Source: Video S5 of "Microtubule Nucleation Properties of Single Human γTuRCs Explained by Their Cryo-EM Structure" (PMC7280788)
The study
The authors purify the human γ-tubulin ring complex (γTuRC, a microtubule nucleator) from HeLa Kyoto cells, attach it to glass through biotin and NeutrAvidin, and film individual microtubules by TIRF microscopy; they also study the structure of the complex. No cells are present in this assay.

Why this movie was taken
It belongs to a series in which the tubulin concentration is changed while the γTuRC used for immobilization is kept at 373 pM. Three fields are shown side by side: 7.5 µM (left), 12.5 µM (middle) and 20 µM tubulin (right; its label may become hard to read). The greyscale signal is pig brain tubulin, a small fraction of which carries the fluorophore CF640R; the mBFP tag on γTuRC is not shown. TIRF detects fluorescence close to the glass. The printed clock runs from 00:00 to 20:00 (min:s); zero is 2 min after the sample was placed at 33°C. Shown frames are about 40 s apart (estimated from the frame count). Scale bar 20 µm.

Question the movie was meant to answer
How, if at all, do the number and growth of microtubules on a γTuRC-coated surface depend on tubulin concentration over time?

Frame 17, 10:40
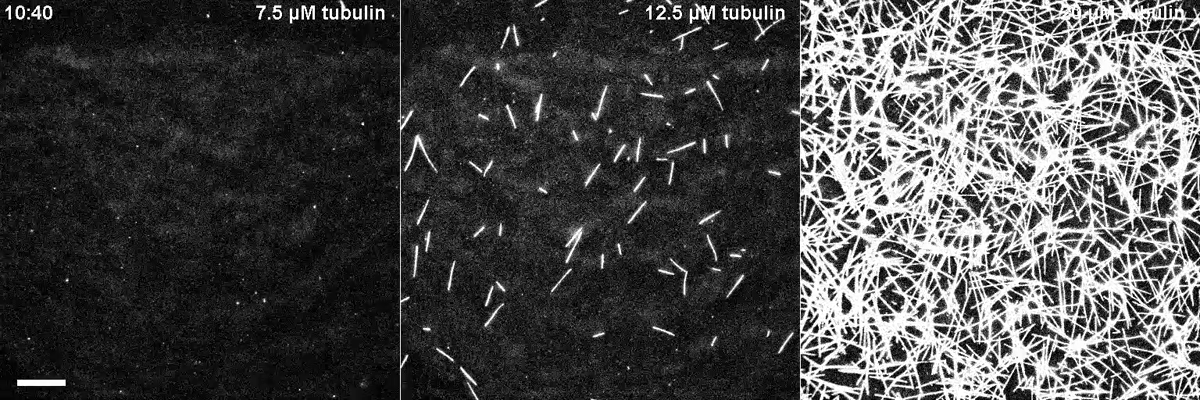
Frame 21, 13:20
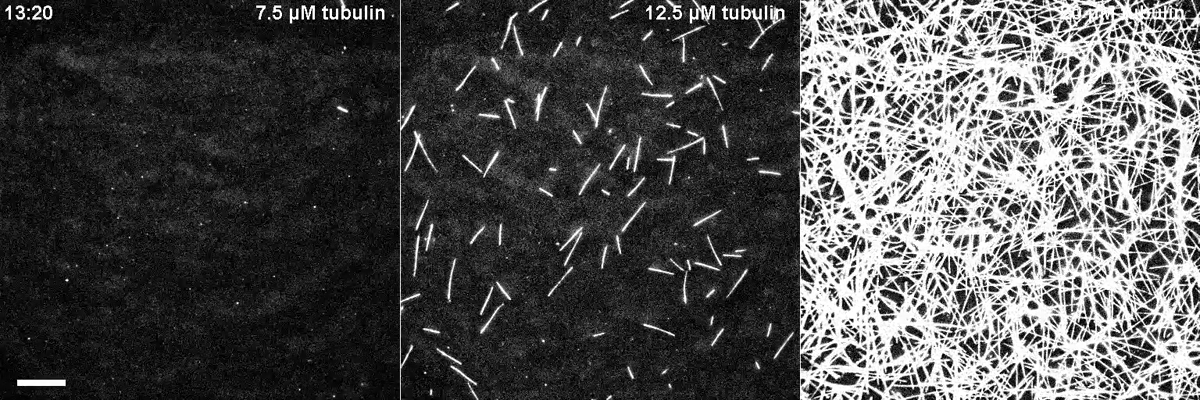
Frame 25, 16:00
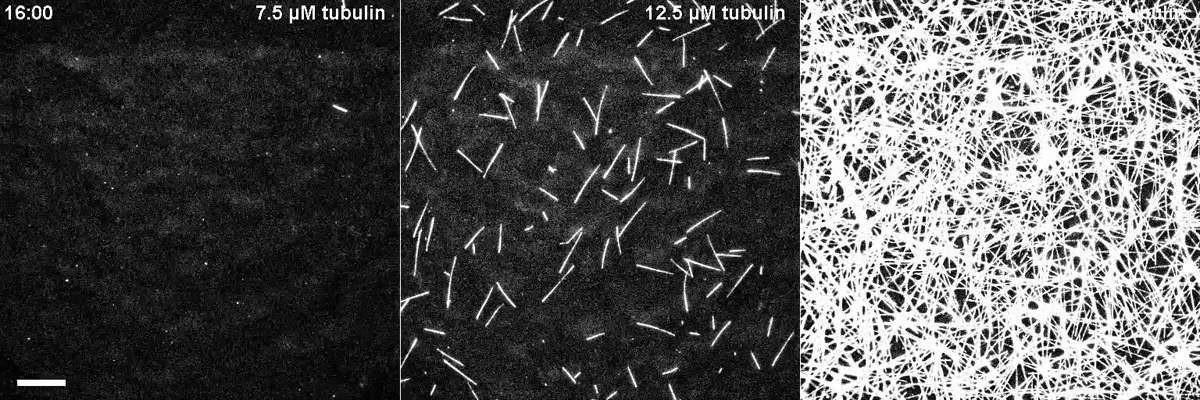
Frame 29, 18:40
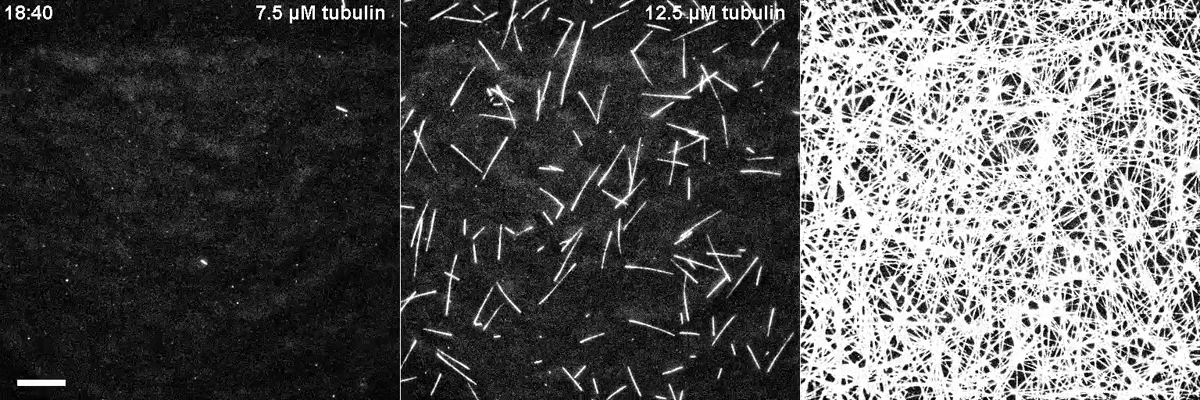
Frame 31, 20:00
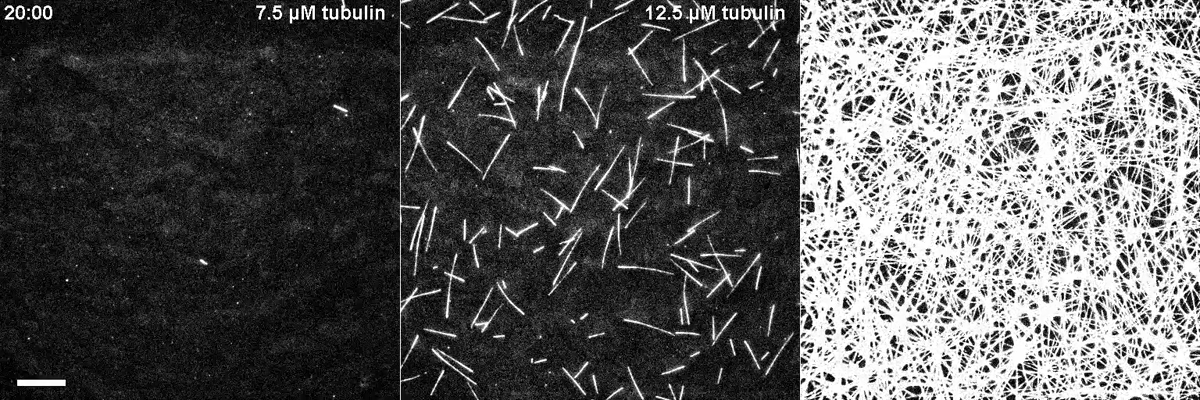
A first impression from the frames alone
Shrinking microtubules usually stop at a stub and regrow, although no rescue factor was added. Seen: filaments lose about 3–7 µm from one end within one 40 s interval (first around 08:00–08:40, many after 15:20). They usually keep a visible remnant that lengthens again, and few if any clearly vanish. Known: with pure tubulin and no rescue proteins, rescue is generally uncommon and fast shrinkage tends to run to the end. Inference: frequent regrowth may mean that lattice stuck to the surface, GTP-tubulin islands or damage-repair sites, or a stable minus-end segment on γTuRC stops shrinkage. Alternatively, the filament shrinks back to the complex, which then restarts within the 40 s gap. That last option would mean a γTuRC that has fired once restarts faster than a naive one.

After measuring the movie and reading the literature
Shrinking microtubules halt midway and regrow
In one field of pure tubulin, 23 clear shrinkage events were found on microtubules grown from glass-bound γTuRC; 22 left more than 1.4 µm of filament, and 17 of the 19 that could be followed were measured growing again, which fits ordinary rescue better than a restart by the nucleator.

The first reader saw microtubules in the 12.5 µM field lose several micrometres and regrow, and wondered whether a γTuRC that has fired once restarts fast. The observation holds in this field; the restart reading does not explain most of it. Three decisive tests could not be run: fast kymographs without EB3, the mBFP channel, and seeds at 12.5 µM.

The stage is stable. Forty-seven candidate losses were made into kymographs; I kept 23 clear end losses by eye, not blind to their fate. They remove a median of 5.2 µm, and twenty fall at frame 24 or later. Four happen in the last interval. Of the other nineteen, seventeen tips were measured advancing again, two of them after more shortening, and two are hidden by a crossing filament.

What remains is mostly the old filament. Twenty-two of 23 remnants exceed 1.4 µm. At about 23 nm/s (read from Fig 3D), a restarted microtubule would reach about 0.9 µm between frames. In the 18 remnants long enough to test, the uneven fluorescence correlates across the loss at a median of 0.74, below the 0.87 of a no-loss interval but far above the reversed profile (-0.13). One filament, (332,251), shrank to about 1 µm and could be a restart; (244,80) is marginal. Stopping points show no excess at crossings (4 seen, 4.9 expected).

Partial shrinkage with regrowth also appears in Video S4 at 15 µM and in both filaments of Video S2 with EB3. Against a general rule, some crowded S4 kymographs look like near-complete losses, and the 7.5 µM panel gave three unchecked disappearances. The claim is therefore kept to the 23 events, and no rescue rate is given.

The paper prints the behaviour without comment: EB3 kymographs (Fig 2E) are sawtooth-shaped, and one seed-grown microtubule without γTuRC or EB3 shrinks partly and regrows (Fig 2B). The text does not discuss rescue. The Fig S2 page and Fig 4 were not viewed.

The best account is ordinary catastrophe and rescue in surviving lattice, with the γTuRC-held end in place (about 90%). Loss, remnant and regrowth are seen; the plus-end identity is inferred from the paper; why shrinkage stops is untested, with free tubulin, repaired damage, surface contact and crowding agent all possible. Rescue without added factors, and its promotion by GTP-tubulin repair, are known (PMC13229199), and re-nucleation from one γTuRC has been measured (PMC10940162). What is left as new is a count in one field.

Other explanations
1. Full loss to γTuRC and restart within 40 s: argued against by length and profile together in 18 of 23, by length alone in 4 (one of these, (244,80), marginal); left open for 1, (332,251). Under 5% as the general explanation. mBFP was not available to test it directly.
2. Tips leaving the TIRF layer or swinging: real in some raw detections (a check events 5–8; many in S4) and removed by eye. In the kept set the tip usually resumes from the shortened position at roughly 0.8–1.1 µm per frame. About 5%.
3. Crossings stop shrinkage: 4 of 23 against 4.9 expected; no sign of it, but small sample.
4. Surface-stuck lattice, GTP islands or repaired light damage: compatible and untested; about 30% as an important contributor (inference).
5. A stable segment next to γTuRC: does not fit the median stop 6.3 µm from the base; possible for the one or two shortest stubs.
6. Distal breakage: not excluded at 40 s; about 3%, because Fig 2B and 2E show steep end shrinkage.

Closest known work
Nearest opened: PMC13229199 (2026), which measures rescue with no enzyme at 7 and 12 µM tubulin and states that rescue without repair depends only shallowly on tubulin and is not seen at 3 and 5 µM. Same phenomenon; different in that the filaments are not described as γTuRC-grown.
PMC10940162 (Rai 2024, opened): re-nucleation from the same γ-TuC after depolymerization, with tubulin alone or factors, strongly raised by CDK5RAP2. This is the first reader's restart idea already measured; here the lattice survives.
PMC3260198 (abstract; opened by word search, no matching passage): GMPCPP islands induce rescue.
PMC7280784 (abstract only): tubulin incorporation at damage sites and rescue.
PMC9930161 (opened): γTuRC stays on nucleated microtubules for tens of minutes.
PMC7338055 (opened): few catastrophes with Xenopus γTuRC, unlike here.
Left as new: only a count of such events on γTuRC-grown filaments in one field.

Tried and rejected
Drift and repeated frames: none. Raw loss list (75 small losses) mixed noise and swings; replaced by kymographs. The automatic length tracker failed on crossings (e.g. length 0 for event 11); tips remeasured, still spoiled for events 26 and 42. Many 'vanish' calls in S4 were swings or overlap, others unresolved, so no S4 rescue fraction. Crossing-induced rescue: no excess. Rescue against γTuRC density: too few clean events.

